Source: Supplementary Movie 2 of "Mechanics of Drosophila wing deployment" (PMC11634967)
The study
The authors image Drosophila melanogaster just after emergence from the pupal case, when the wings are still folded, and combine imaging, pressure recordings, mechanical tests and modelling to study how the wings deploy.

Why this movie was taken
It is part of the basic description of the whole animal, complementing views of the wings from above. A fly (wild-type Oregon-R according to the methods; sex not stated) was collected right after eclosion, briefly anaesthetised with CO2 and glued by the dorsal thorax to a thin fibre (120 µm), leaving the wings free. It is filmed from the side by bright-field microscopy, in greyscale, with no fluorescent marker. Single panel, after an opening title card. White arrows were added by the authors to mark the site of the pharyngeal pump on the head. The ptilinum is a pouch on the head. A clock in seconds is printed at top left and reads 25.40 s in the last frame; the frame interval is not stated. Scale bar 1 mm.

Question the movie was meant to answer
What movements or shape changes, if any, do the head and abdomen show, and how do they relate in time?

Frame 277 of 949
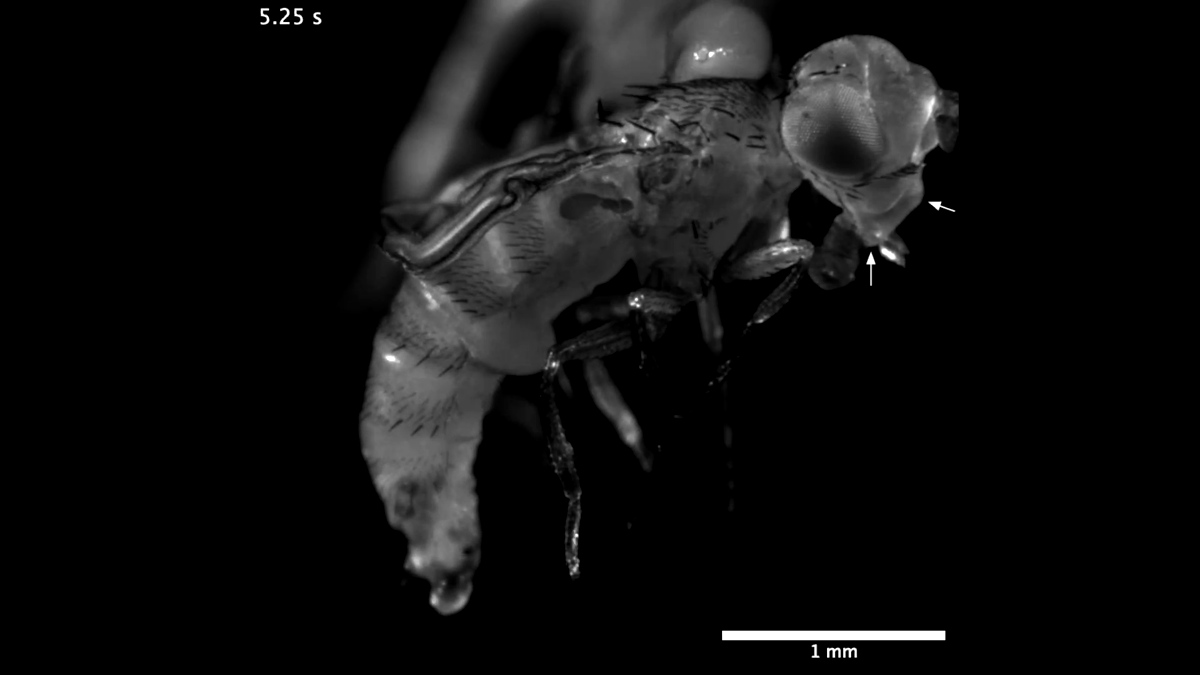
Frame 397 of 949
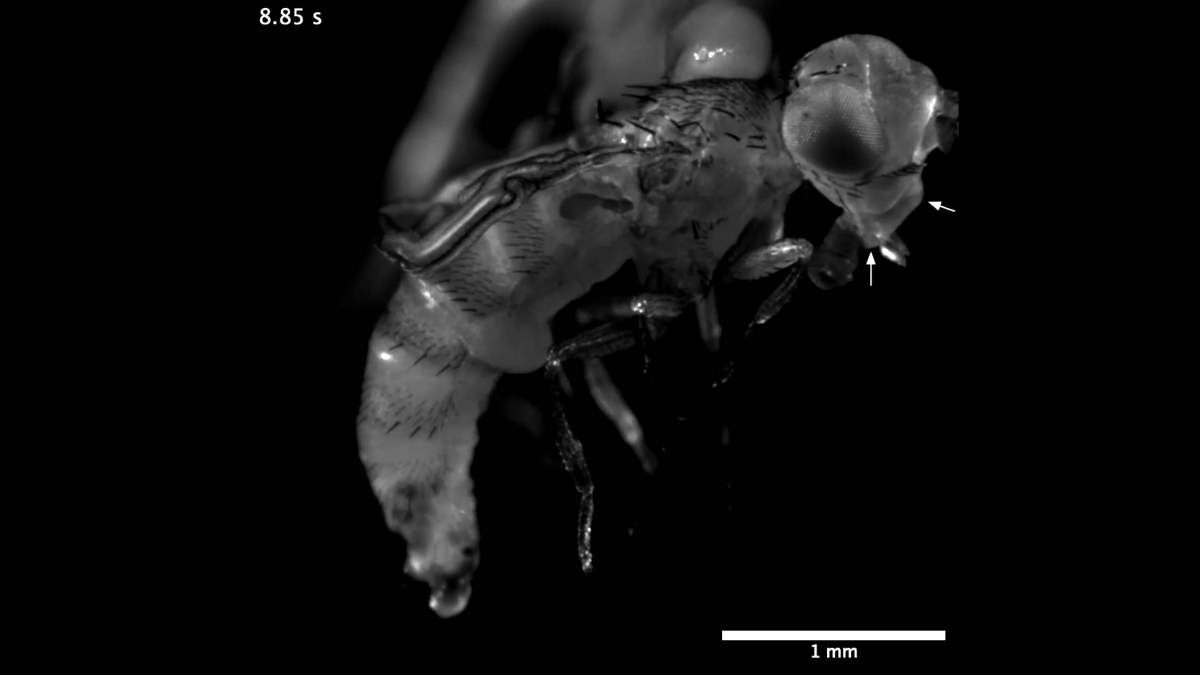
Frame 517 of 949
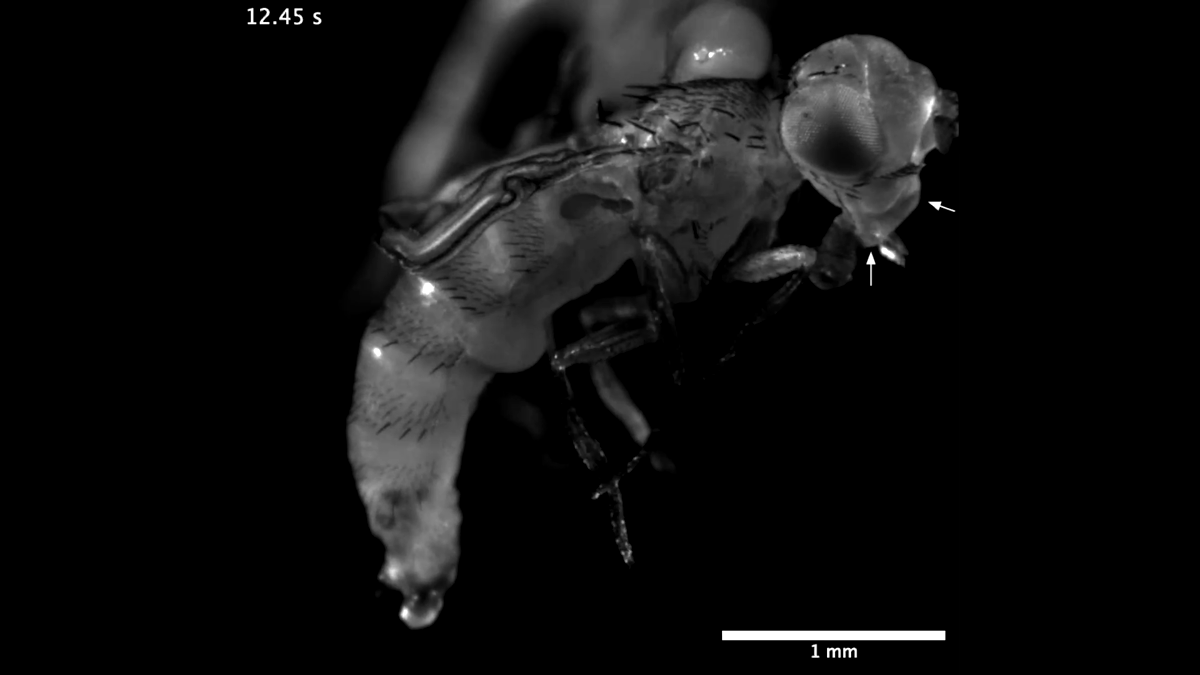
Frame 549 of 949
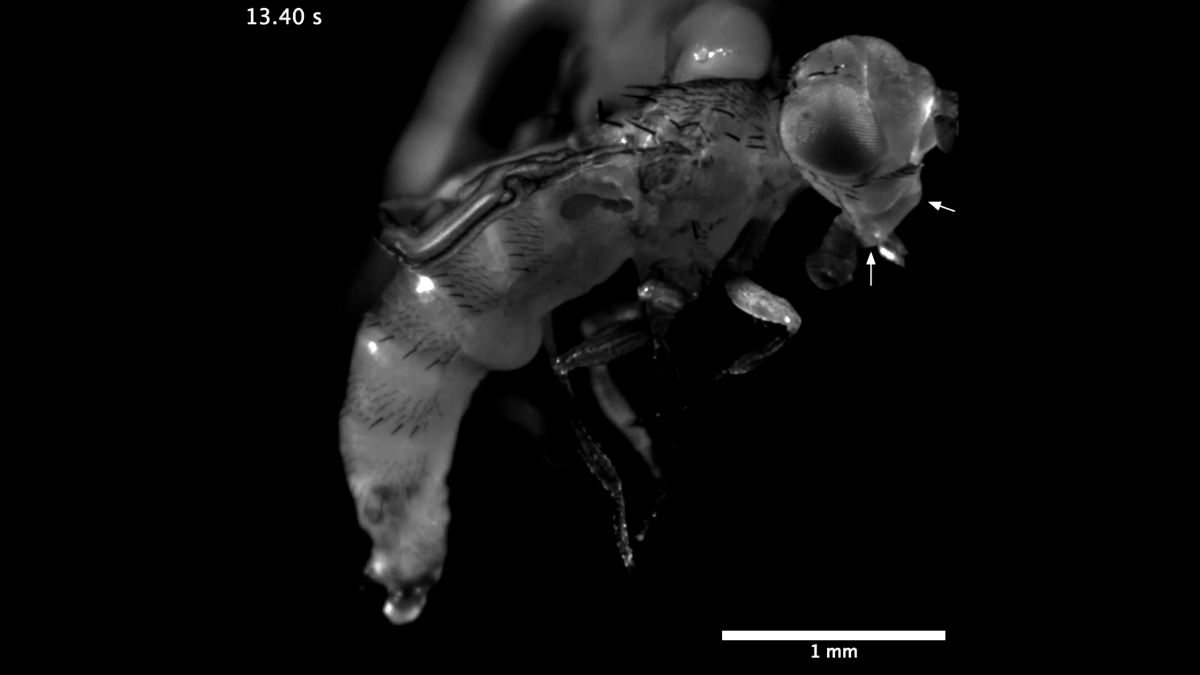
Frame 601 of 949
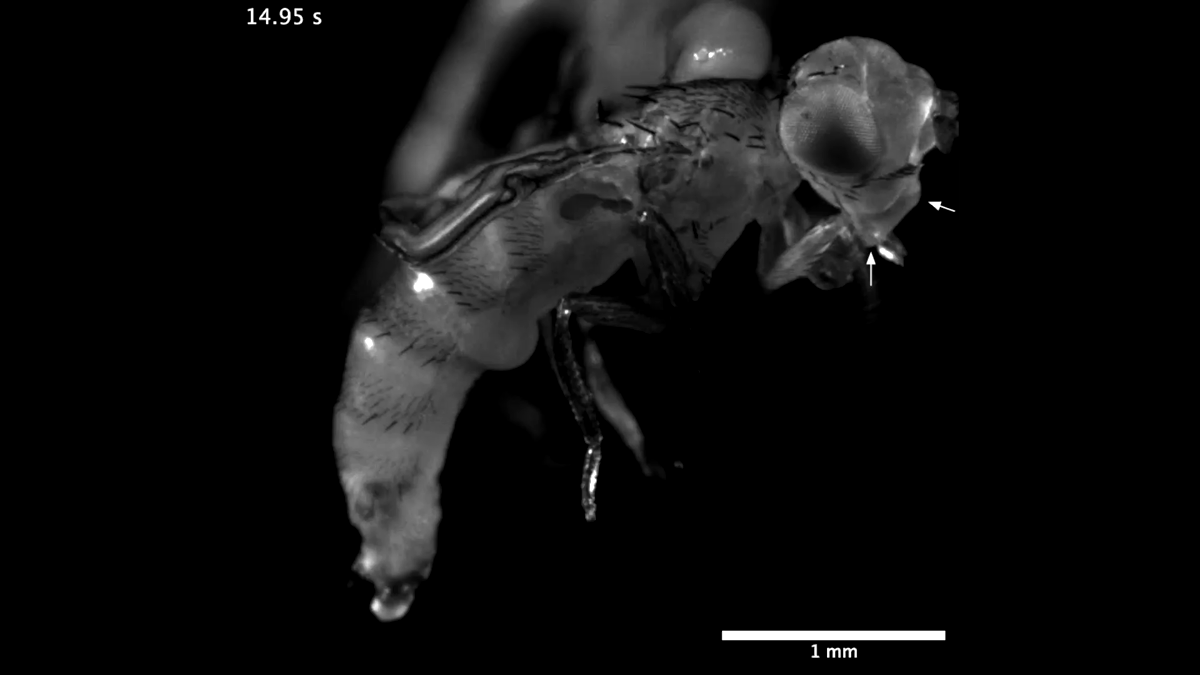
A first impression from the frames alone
The deepest pharyngeal strokes seem to fall when the abdomen is letting go. Seen: the strokes the notes singled out as deep (2.64 s, 14.59 s, 22.04 s, and nearly 13.03 s) all fall while the rear abdomen is re-extending or unbending. In three of the four the soft head front is sinking or flat. Strokes during the gentle hold and the large shortening at 16.81 s looked ordinary. Inference: pump tempo may ignore the abdomen while stroke depth does not. Dilator muscles must pull a soft clypeus inward against head hemolymph pressure, so lower pressure could allow a deeper dent with the same motor command. The clypeus is also fuller between strokes from 22.5 to 24.9 s as the head front bulges, which fits a pressure-loaded wall. If so, abdomen and pump interact mechanically rather than neurally, and stroke depth could report pressure non-invasively. The deep strokes were noticed by eye and not tested against all 37.

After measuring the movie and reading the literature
Fly's air-swallowing strokes deepen with body state
In one newly emerged fly, the dents of the lower face made while swallowing air are deepest when the head is drawn back and mostly when the abdomen is held out straight (all 7 strokes with the head furthest back are among the 12 deepest of 37); whether lower fluid pressure or a stronger muscle command causes this was not tested.

Pressure, muscle activity and a second fly could not be examined, so the cause below is untested.

A newly emerged fly pumps air into its gut by pulling the soft lower face (clypeus) inward while its abdomen squeezes and stretches. The first reader noticed by eye that the deepest strokes fall when the abdomen lets go, and suggested that lower head pressure lets the face dent further. I measured every stroke.

After registering the head on the eye, the clypeal edge gives 37 strokes, about 0.67 s apart and 16 to 27 um deep. The four named strokes rank 2nd, 3rd, 6th and 7th; the one called ordinary at 16.8 s ranks 31st. The deepest, at 15.4 s, was missed.

The relation differs from the description. Release of the abdomen covers 7 of the 12 deepest strokes but also 10 of the other 25. Held posture does better: 6 of 8 strokes with the abdomen steady and straight are among the 12 deepest, against 1 of 15 with it steady and curled. Head position does best: 7 of 7 with the head furthest back, 0 of 16 with it furthest forward. Head position explains about 59% of variance in held-out blocks; head-front bulge alone explains none. These strokes come from only about three episodes.

Illumination and thorax are stable. Focus and eye brightness vary with depth; after correcting for them, head position and lengthening rate hold, but bulge, curl, length and sinking rate do not. A control face edge also follows lengthening rate, so that association is less secure. A high edge threshold weakens the pattern.

Pressure load is plausible: troughs follow the bulge, its sinking precedes deep strokes, and recovery is slower with the head back. Against it, the resting face does not follow the bulge, and 4 of 4 straight-abdomen strokes with a high bulge are deep. A shared motor state that straightens the abdomen and pulls harder on the pump fits about as well. The paper describes the stretched abdomen as the high-pressure state.

The source text, Fig. 1, supplement text, review file and movie list report pumping and abdominal contraction but no stroke depth. None of four other movies resolves strokes. The nearest opened paper shows stroke-size modulation in mosquito drinking; what remains new is the link with head position and abdominal posture during air swallowing, in this one fly. It is a lead to repeat with pressure recording.

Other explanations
1. Shared central drive (about 35%): the motor state that straightens the abdomen and draws the head back also drives the dilators harder. For: depth follows held posture even when bulge is high; deeper strokes have slightly longer intervals (0.33, p 0.05). Against: no brighter internal flash, though it is undersampled. Untested: muscle activity.
2. Head or neck posture changing pump mechanics or the view (about 25%). For: head x is the best predictor; focus and eye brightness covary with depth. Against: the head moves only about 3 px (14 um), the yaw proxy is not significant (-0.35, p 0.14), head x survives pose control (-0.61), and such small geometry can hardly give a 1.7-fold change (inference).
3. Sampling, coding or selection by eye (about 5% as the whole explanation): the association survives removal of the four named strokes, two-sample troughs and thresholds 25 to 40, but weakens at 60.
4. Leg activity or arousal: 0.38, p 0.08; partialling it leaves head x -0.74 and curl -0.50.

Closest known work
Nearest: PMC5861067 (opened, passages): mosquito head pumps change stroke volume between continuous and burst drinking. Same: stroke size is modulated. Differs: drinking; head hemolymph pressure assumed atmospheric; no abdominal relation. Left as new: stroke depth covarying with head position and abdominal posture during post-eclosion air swallowing, in one fly.
PMC11616994 (opened, passages): Drosophila cibarial pump volume and frequency change in mechanosensory mutants. Same pump; feeding, neural control, no body pressure.
PMC6465363 (opened, passages): abdominal pumping and hemocoel pressure in a beetle, with compartmentalisation; abdomen shape need not report head pressure. No head pump.
PMC6936260 (opened, passages): abdominal contractions and wing extension; no pump kinematics.
PMC4447283 (abstract only): swallowing suppresses abdominal EMG in cats and humans.
PMC7316511, PMC5315463 (openings only): proboscis motor neurons.
Non-open classics on fly wing expansion could not be read.

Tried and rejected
Release as trigger: 7 of the 12 deepest versus 10 of the other 25; uncurling rate -0.05. Fuller resting clypeus as a pressure sign: present late (edge 923.05-924.02 versus 922.82 +/- 0.35 px elsewhere) but rest does not follow bulge across strokes. Tempo ignoring the abdomen: next interval correlates with length (0.49) and bulge (-0.39). Raw bulge: no association; only the detrended version correlates. A regression pass failed through NaNs in a median filter and was redone; its control edges were unaffected. An earlier pre-rest-only depth gave similar associations. Limits: one fly, 25 s, about 3 state episodes, many tests, uncorrected p values.

